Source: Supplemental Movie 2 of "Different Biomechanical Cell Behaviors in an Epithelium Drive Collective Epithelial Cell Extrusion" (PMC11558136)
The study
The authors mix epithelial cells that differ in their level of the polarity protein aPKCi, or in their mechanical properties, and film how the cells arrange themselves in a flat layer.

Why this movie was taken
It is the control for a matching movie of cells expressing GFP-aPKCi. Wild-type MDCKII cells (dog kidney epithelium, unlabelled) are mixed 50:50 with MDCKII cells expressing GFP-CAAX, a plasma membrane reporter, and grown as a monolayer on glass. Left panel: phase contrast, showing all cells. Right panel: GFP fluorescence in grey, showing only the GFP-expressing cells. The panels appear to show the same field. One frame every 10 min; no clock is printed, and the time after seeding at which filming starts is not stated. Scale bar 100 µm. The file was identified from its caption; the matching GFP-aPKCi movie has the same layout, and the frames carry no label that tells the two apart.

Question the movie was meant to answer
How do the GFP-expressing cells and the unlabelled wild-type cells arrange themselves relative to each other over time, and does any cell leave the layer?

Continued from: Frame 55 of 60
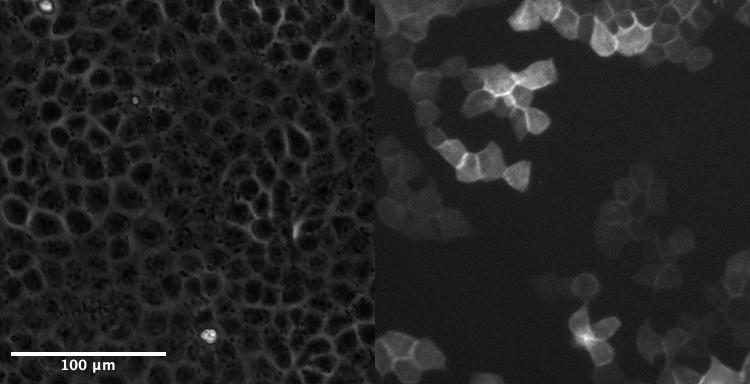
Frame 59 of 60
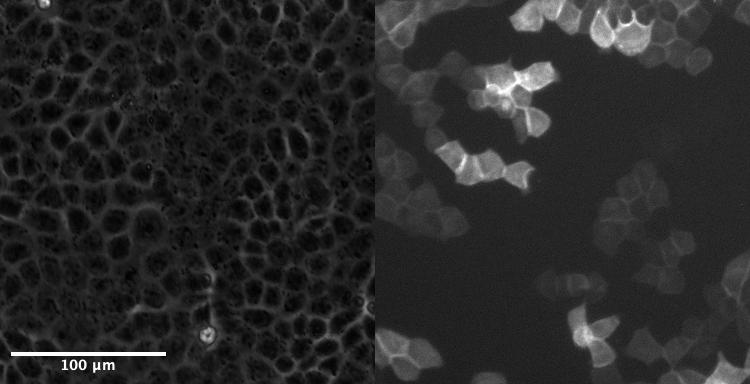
Division continues at the edge of the bright GFP patch. Its dim, angular cell rounds within ten minutes, gains a sharp GFP-CAAX rim and stays spherical for about ten minutes. By now it forms two adjoining lobes, as expected from cytokinesis, though neither has respread. Beside it, the small GFP body that had been refractile for over three hours loses its shine and leaves a granular area and a diffuse GFP spot, as if it were breaking up or being taken in by a neighbour. In the dim pair near the lower cluster, the round cell also becomes lobed and then joins a row of small bordered profiles, favouring division over fragmentation for both cells.

The lower cluster still supports extrusion. Three GFP cells converge on a compact, rounded GFP-CAAX body coinciding with the refractile body in phase contrast, and no daughters have appeared after 40 minutes. The lost cell probably remains attached above the junction. A bright border now runs from it toward the dividing pair, possibly under tension.

The chain's end cell acquires a concave free border within ten minutes as a dark, smooth unlabelled oval appears against it in phase contrast, so a wild-type cell is probably rounding there. The two populations remain interlocked, without sorting, and one probable GFP-cell loss does not indicate selective elimination.

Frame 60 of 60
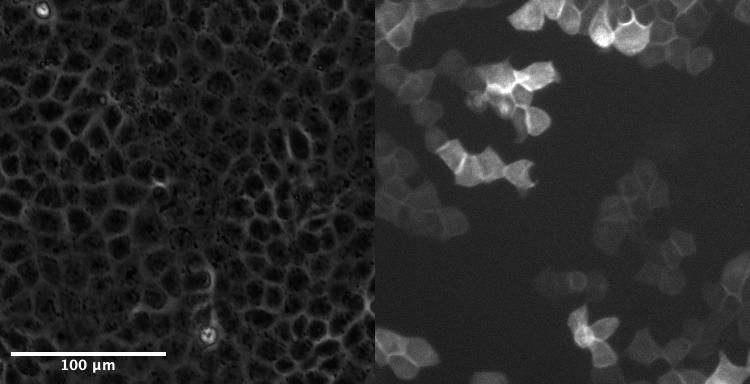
The bright patch's newest GFP daughters are separating, which confirms cytokinesis. Within ten minutes their paired lobes become a small, rounded outer cell on a narrow bright neck and an angular inner cell tucked against the patch. The outer daughter's inner ring is probably a domed apical surface, so it has not yet flattened.

The wild-type cell beside the chain's end is probably dividing. Its single oval profile has become two small dark profiles on either side of a refractile cleft within ten minutes, while the chain's end cell wraps further around it, its concave border deepening between drawn-out corners. Shared junctions probably pull the GFP cell in as the furrow closes. One small cell in the dim row becomes a clear ring, leaving its reintegration open.

The compact GFP-CAAX and refractile body persists among three neighbours, still suggesting extrusion without visible detachment. Over nearly ten hours, divisions enlarge GFP groups, but their borders stay interlocked with wild-type cells. This supports mixing without evident sorting; one probable loss from each population does not show selective elimination.

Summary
The MDCKII sheet stays closed for nearly ten hours while its cells divide repeatedly in the plane of the layer. Junctions couple neighbours, so when a cell rounds for mitosis it reshapes the cells beside it, and daughters respread next to each other. A GFP-CAAX cell already dividing at the start separates by 20 min and settles by about 50 min. More GFP divisions follow from about 60 min, and an unlabelled wild-type cell divides among GFP neighbours by 2 h 50 min. Divisions continue to the end in both populations, turning larger cells into groups of smaller ones. Groups grow mainly by adding daughters, and neighbour exchange is limited.

Dividing cells often pass through overlapping, probably blebbing lobes that mimic death (around 3 h 40 min and 8 h 10 min) but settle as daughters. Two losses are probable. At 2 h 40 min a wild-type cell vanishes from the sheet and is replaced by a refractile body that fragments. From 8 h 30 min one of four GFP cells near the lower edge becomes a compact, refractile body between three neighbours, still in place at 9 h 50 min.

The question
The movie answers partly. GFP cells remain in irregular, branching groups interlocked with wild-type cells (frames 1, 23, 48 and 60). They neither disperse nor gather behind a smooth boundary, and division explains most patch growth. In the companion GFP-aPKCi movie, which runs about 65 hours, labelled cells become drawn into dense cords and many refractile bodies collect above the layer, already by 10 hours; neither happens here. Starting patchiness, one field and ten hours leave slow sorting untested; very dim GFP cells might also pass as unlabelled.

One wild-type cell (frames 16–21) and one GFP cell (four cells in frame 48; compact body in frames 53–60) probably leave the layer, though full detachment of the GFP cell is not seen. There is no evidence of selective loss. The control identity rests on the caption, and the behaviour is consistent with it.

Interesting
1. The GFP cell that is probably extruded is a daughter of an unusually long mitosis: its mother stays round for about 100 min (frames 31–32 to 41), against 10–30 min in most other divisions, and the daughter turns refractile about 100 min after cytokinesis. In other cells, prolonged mitosis activates p53 in daughters through 53BP1 and USP28 [PMC4946878]. Local crowding, from two cells to four, is the main alternative. Confidence is low from one event. Test with H2B and caspase reporters, p53 loss, and varied density.

2. A GFP-positive body about 4–6 µm across appears between two daughters in the bright patch about an hour after they divide, stays refractile for about 3.5 h (frames 35–57), then becomes granular. Both daughters remain. It could be a fragment shed at division, or an apoptotic body later cleared by neighbours. Confidence is moderate that it is labelled, low for its origin. Test with confocal sections, a caspase reporter and a pH-sensitive membrane label.

3. GFP cells curve around unlabelled cells that round up and divide, leaving drawn-out corners (frames 34 and 60). Mitotic pressure, which in MDCK cells deforms neighbours [PMC4696517], and persistent junctions probably combine to roughen interfaces and oppose sorting. Confidence is moderate for the deformation, low for that consequence. Test with E-cadherin imaging, junction laser cuts and division blockade, measuring boundary shape.

